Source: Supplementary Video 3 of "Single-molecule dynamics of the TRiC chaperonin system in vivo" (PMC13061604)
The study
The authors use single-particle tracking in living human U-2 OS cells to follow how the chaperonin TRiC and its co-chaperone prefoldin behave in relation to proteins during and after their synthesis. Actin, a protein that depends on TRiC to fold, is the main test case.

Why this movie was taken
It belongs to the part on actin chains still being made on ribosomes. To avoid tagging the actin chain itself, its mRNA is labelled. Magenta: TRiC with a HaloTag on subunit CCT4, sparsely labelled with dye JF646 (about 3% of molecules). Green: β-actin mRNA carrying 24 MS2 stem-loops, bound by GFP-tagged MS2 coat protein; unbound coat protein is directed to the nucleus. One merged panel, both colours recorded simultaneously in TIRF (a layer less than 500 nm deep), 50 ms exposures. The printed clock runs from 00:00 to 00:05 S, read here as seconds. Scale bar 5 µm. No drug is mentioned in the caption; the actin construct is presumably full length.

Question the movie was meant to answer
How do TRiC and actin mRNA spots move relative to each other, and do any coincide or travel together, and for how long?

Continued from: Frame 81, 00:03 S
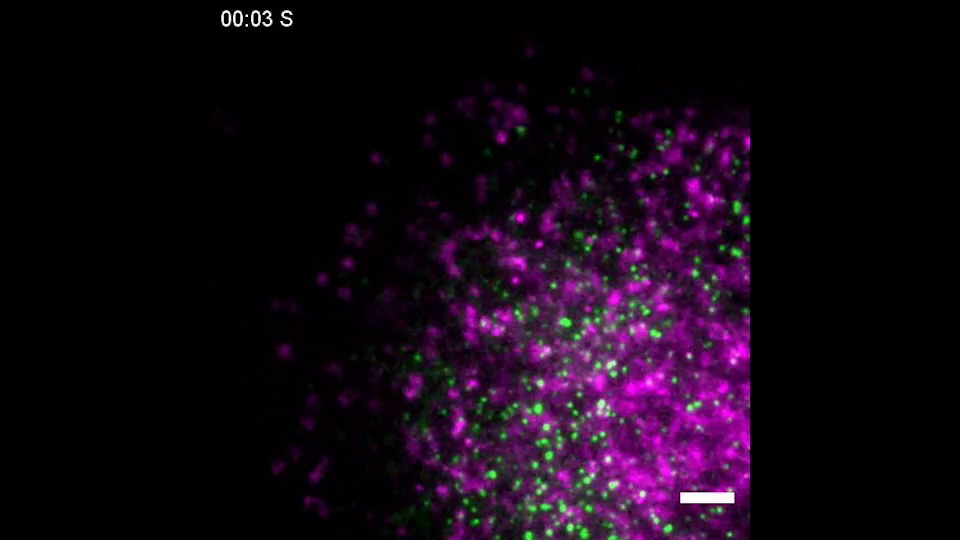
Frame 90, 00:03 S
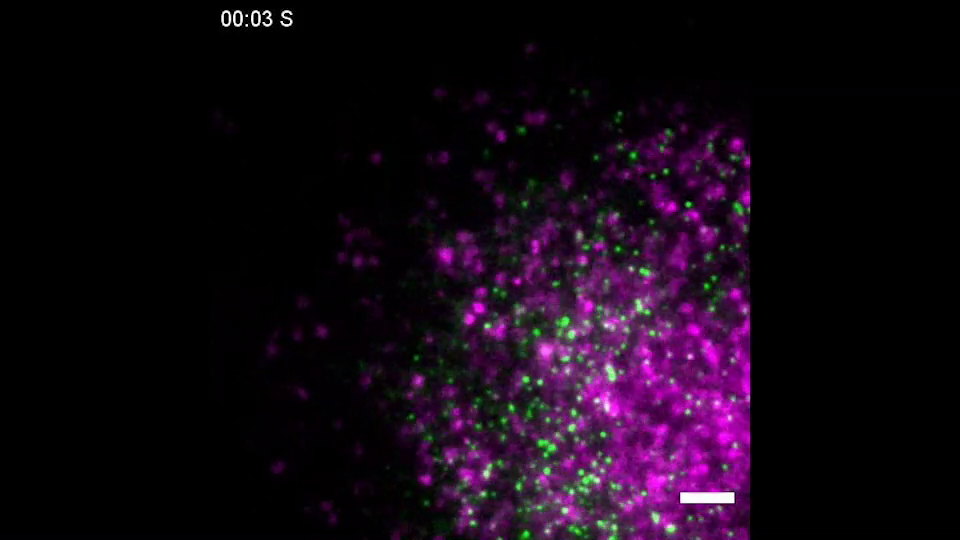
TRiC keeps sampling actin mRNAs in short visits, while the strongest and most lasting TRiC gathers where little mRNA is visible. The lower central mRNA group carries at most weak TRiC signal over the haze at first; TRiC then collects just below it as its messages spread into a short row, and only at the end does bright TRiC lie against them again. A bright, nearly fixed mRNA in the central cell body picks up TRiC for little more than one exposure. Messages below and to its right hold TRiC longer, probably 0.15 s, without leaving their place. Several nascent chains on one message could favour such captures, but TRiC crowding could also produce this pattern.

At the left of the central cell body, TRiC spreads and then condenses into a bright patch that occupies the same place through nearly the whole interval, but the mRNA beneath is too faint to support binding.

Without mRNA, one fixed TRiC spot at the upper cell-body edge vanishes within a single exposure, fitting bleaching, blinking or release, while another below it persists throughout. Joint travel remains unseen.

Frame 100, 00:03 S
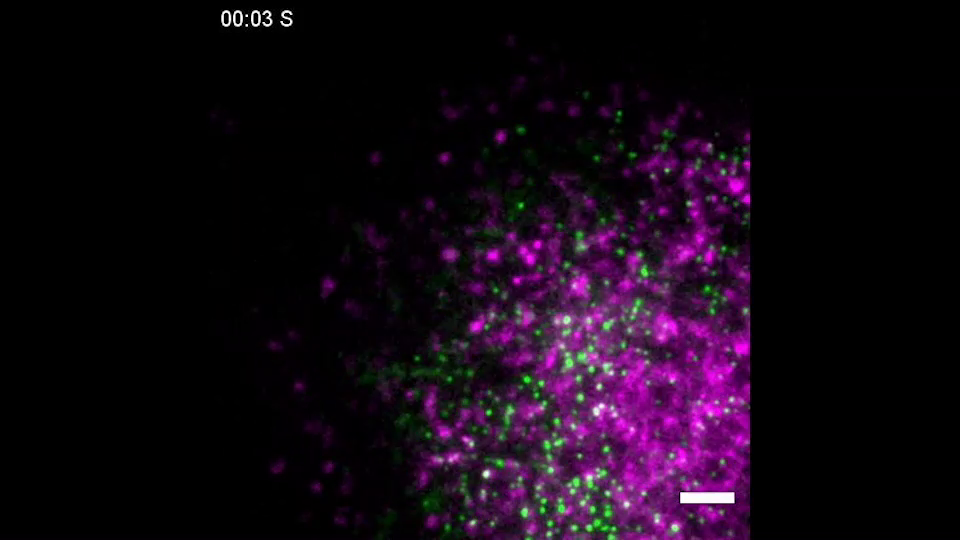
TRiC visits and leaves a bright pair of actin messages in the central cell body while the messages stay put, again favouring brief engagement. Its overlap builds over the first exposures, probably 0.1-0.15 s, then vanishes, leaving the mRNA signal bright. Only later does the pair itself dim, so loss of the mRNA from the illuminated layer cannot explain the earlier TRiC loss, though dye blinking could.

Messages just below start with TRiC, lose most of it, then show compact overlap in the last two exposures. Recapture by nascent actin would fit, as would chance return in this crowded zone. The mRNA group to the upper left gains TRiC mainly at the end.

In the thin margin, several isolated TRiC spots, including the one beside the fixed upper message, keep their places throughout without overlapping mRNA. Other partners could anchor them, but dye stuck to the glass is also possible. The left-edge coat-protein streak returns late. Joint travel remains unseen.

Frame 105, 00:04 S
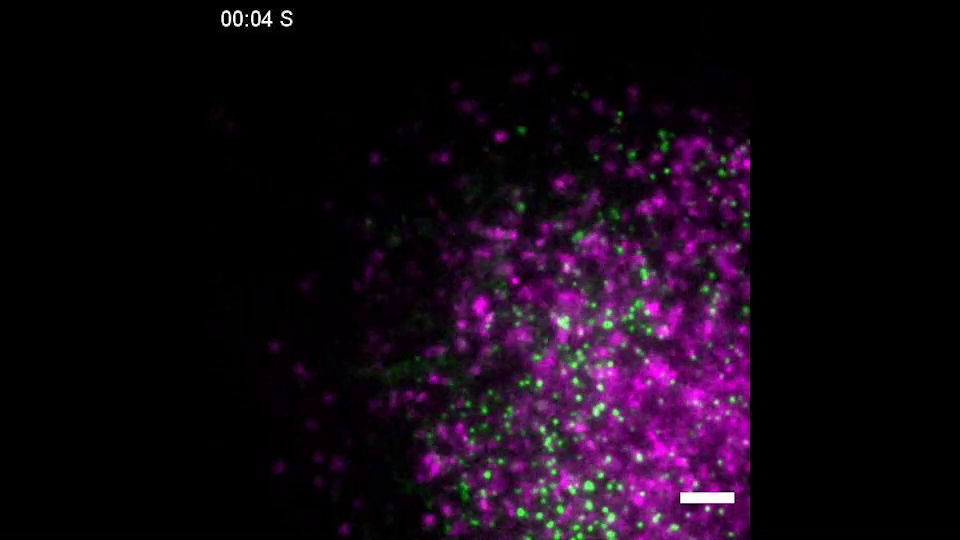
TRiC releases two actin mRNA sites without the messages leaving, which fits brief sampling of nascent chains better than stable capture. The clearest case is a single message low in the cell body: it starts with intense TRiC overlap, loses it by the next exposure, and then stays fixed without TRiC. A tight mRNA pair in the central cell body holds TRiC longer, probably 0.1-0.15 s allowing for a repeated exposure, before the overlap weakens. In both cases dye blinking or bleaching could also end the signal.

The mRNA group to the upper left of that pair loses most of its TRiC midway, then regains overlap in the last two exposures as its messages draw together. Recapture is possible, but so is crowding.

TRiC also condenses into a bright patch right of the central messages with no obvious mRNA partner, while several TRiC patches at the upper cell-body edge scatter. The compact spot among them stays exactly fixed, suggesting anchoring or dye on the glass. Joint travel remains unseen.

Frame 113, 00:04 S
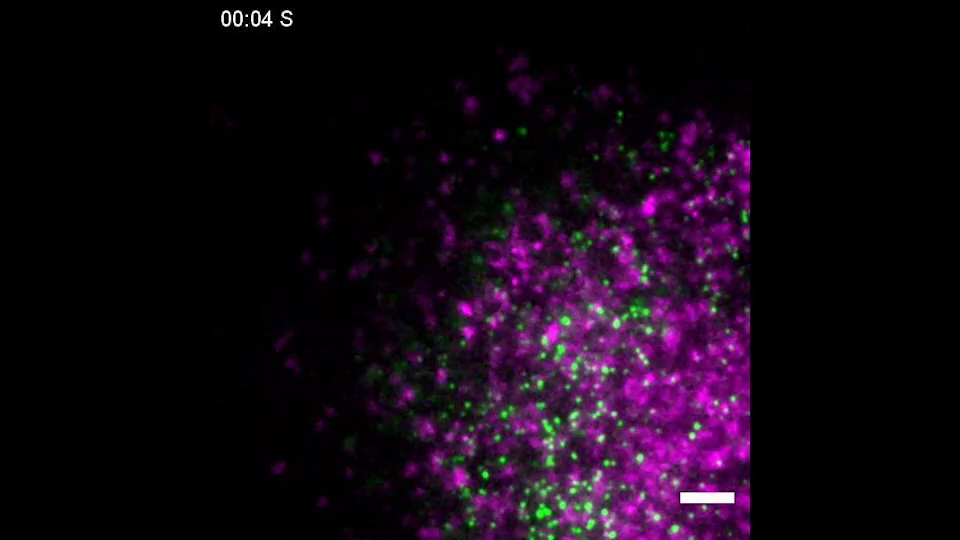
TRiC lets go of the tight central mRNA pair, extending the weakening seen before, then gathers next to it without clearly landing on it. The pair loses most of its overlap within about one exposure while the messages stay near their place. In the last two exposures, compact TRiC appears between neighbouring mRNAs there. Such proximity could precede capture by nascent actin, but offset signals do not show binding.

A short mRNA row to the right is a better candidate: it stays fixed and gains modest TRiC overlap for roughly the last 0.1–0.15 s. A single message lower right keeps partial overlap throughout, but it lies in dense TRiC haze, where coincidence is hard to exclude.

Also at the lower right, TRiC forms a large patch midway without an obvious mRNA partner, then disperses. The left-edge coat-protein streak dissolves into diffuse signal, favouring free or out-of-focus coat protein over mRNA transport. The fixed TRiC spots without mRNA persist, and joint travel remains unseen.

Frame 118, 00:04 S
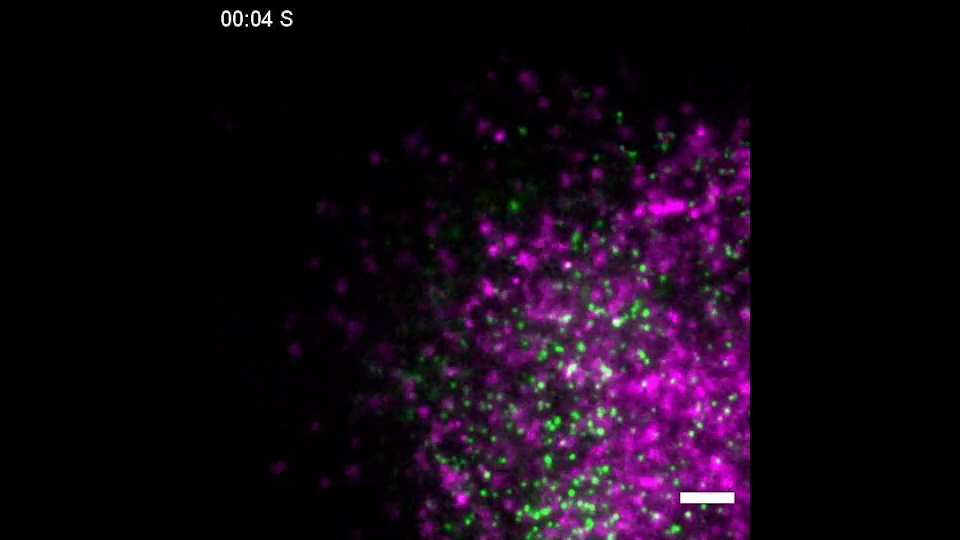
TRiC engages neighbouring actin messages one after another, probably through separate complexes rather than one shuttling between them. An mRNA pair in the central cell body gains intense TRiC overlap past mid-interval and still holds it at the end, as a second, nearly fixed pair about 3 µm to its right brightens with TRiC. That distance is too great for a freely diffusing 1-MDa complex to cover easily in one exposure.

A better candidate for retention is a fixed message above these pairs, which keeps TRiC overlap throughout, roughly 0.2 s allowing for a repeated exposure, and carries more of it in the second half. Nascent actin could hold TRiC there, although replacement or the arrival of further complexes would look similar. The short mRNA row to its lower right loses its modest overlap, and the TRiC beside the earlier pair disperses without clear capture.

Without obvious mRNA, TRiC near the upper right of the cell body lengthens into a bright band and persists, suggesting several complexes confined together, perhaps along a cell structure. Joint travel remains unseen.

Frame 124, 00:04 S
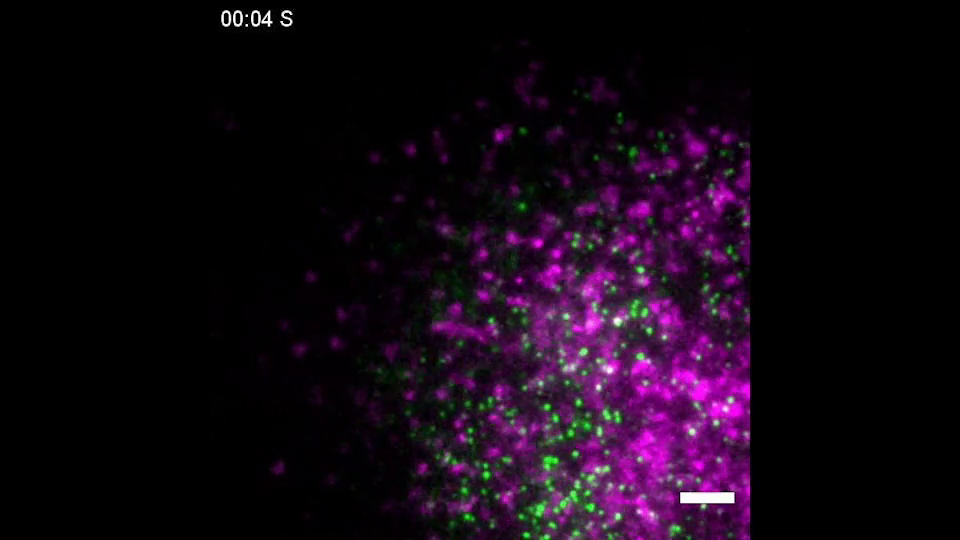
TRiC returns to actin messages it had already visited, so repeated encounters at fixed mRNAs remain easier to demonstrate than one long hold. The message above the two central pairs, earlier the better candidate for retention, stays put while its TRiC overlap weakens, partly recovers and ends intense. The right-hand pair likewise loses much of its TRiC early and regains bright overlap at the end; the left-hand pair keeps its overlap one exposure longer, then largely loses it. Several nascent chains on one polysome could favour recapture, but replacement in dense TRiC haze would look similar.

A faint mRNA just up and left of the fixed message coincides with bright TRiC only briefly, effectively one exposure allowing for a repeated image.

The TRiC band near the upper right collapses to a patch at the next exposure and then breaks up, so its confinement was short-lived. Another streak forms at the left of the cell body only at the end, too late to interpret. Joint travel remains unseen.

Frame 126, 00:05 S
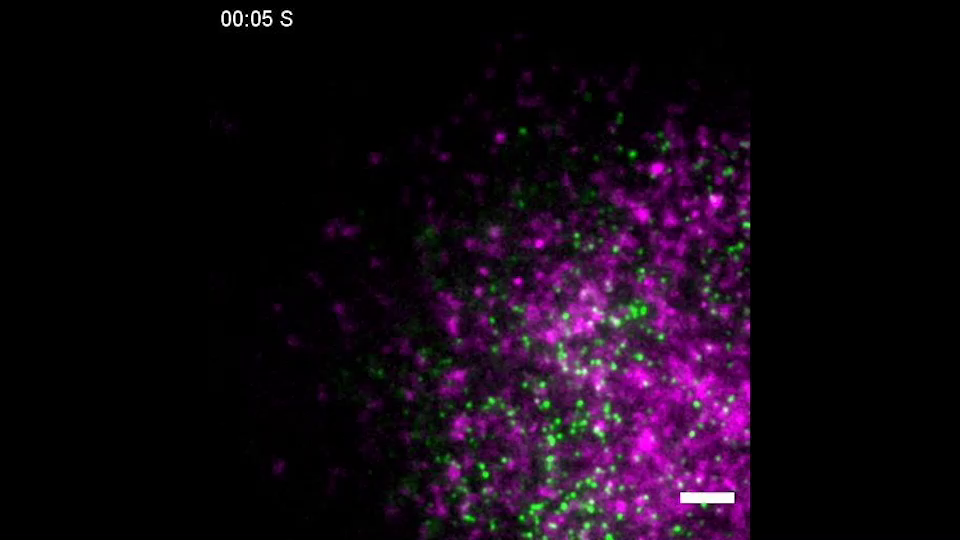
TRiC leaves one actin message that holds its place but stays with two others, so the last exposures show both short and longer contacts. The right-hand pair of the two central pairs keeps intense overlap for one more exposure, then loses it at the next while mRNA remains. The fixed message above the pairs keeps strong TRiC overlap, only somewhat weaker at the end as its mRNA signal also dims slightly; a small shift in depth could account for that. Having carried TRiC in most exposures for over half a second, this message is a reasonable candidate for retention or repeated capture by nascent actin. A single message to the right-hand pair's lower left briefly brightens with TRiC, then stays without it.

A fixed message just below the right-hand pair also keeps TRiC throughout and ends with more, after overlapping it in most exposures of the preceding half-second. One farther down gains overlap after TRiC had appeared beside it. Dense haze still permits coincidence in all these cases.

The TRiC streak at the left breaks up within one exposure, so it was transient. The compact TRiC spots without mRNA persist. Joint travel remains unseen, and mostly immobile messages test it poorly.

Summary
TRiC is an ATP-driven chaperonin that encloses unfolded proteins. Other work shows that it can engage actin while ribosomes are still making it, so a translating β-actin message may offer it several nascent chains. Over about 5 s, labelled TRiC mostly rearranges from one 50 ms exposure to the next, while messages step only about 0.1 µm per exposure. That is roughly 0.1 µm²/s, like the slow β-actin mRNA in fibroblasts, where stripping ribosomes speeds messages up (PMC4764586). TRiC overlaps messages repeatedly, mostly for one to a few exposures, and often leaves while the mRNA remains. A few overlaps last longer: about 0.5 s at a message in the upper cell body early on, more than 0.5 s at two central messages late on, and about 2.1 s from the start at a fixed message low in the cell body, where the TRiC patch sits slightly to one side. This fits brief sampling with occasional retention, but crowding could produce the same pattern. The recording shows neither translation nor folding, and about 97% of TRiC is dark.

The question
The movie answers this partly. TRiC moves more than most mRNAs, and some spots coincide, usually for 0.05–0.3 s and in a few fixed places for 0.5–2 s. Neither frequency nor duration clearly exceeds chance: TRiC and mRNA stayed together for at least 0.25 s in 47 cases, against 43–53 when the two signals were compared at mismatched times. On average, messages carried no measurable extra TRiC, which limits labelled TRiC to roughly 3% of messages at a time; sparse labelling could hide real binding below that. No pair travelled together by more than 0.5 µm, and immobile messages test this poorly. Dense TRiC haze and the false TRiC-like core that compression gives bright mRNAs prevent separating binding from chance by eye. Uncompressed tracks and a non-client mRNA control are needed.

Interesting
Some TRiC stays put without mRNA. About 40 TRiC spots kept their place for a second or more, one beside the isolated marginal message for nearly the whole recording. It could be anchored TRiC or dye on the glass; fixed position is clear, cause is not. Test with dye-only cells without HaloTag. If single dyes last this long, bleaching alone would poorly explain most short contacts.

Several actin messages remain fixed in or near the thin margin, suggesting tethering (moderate confidence). Disrupting actin filaments, microtubules or zipcode binding separately could identify the anchor; puromycin would test whether ribosomes contribute.

Certain messages regain TRiC after losing it, notably at 00:02 and 00:04. Multiple nascent chains could promote recapture (low confidence, given the haze). Imaging nascent chains, for example with SunTag on a TRiC-client reporter, alongside sparser TRiC could test whether return rate rises with ribosome load; puromycin and a non-client mRNA would be controls.

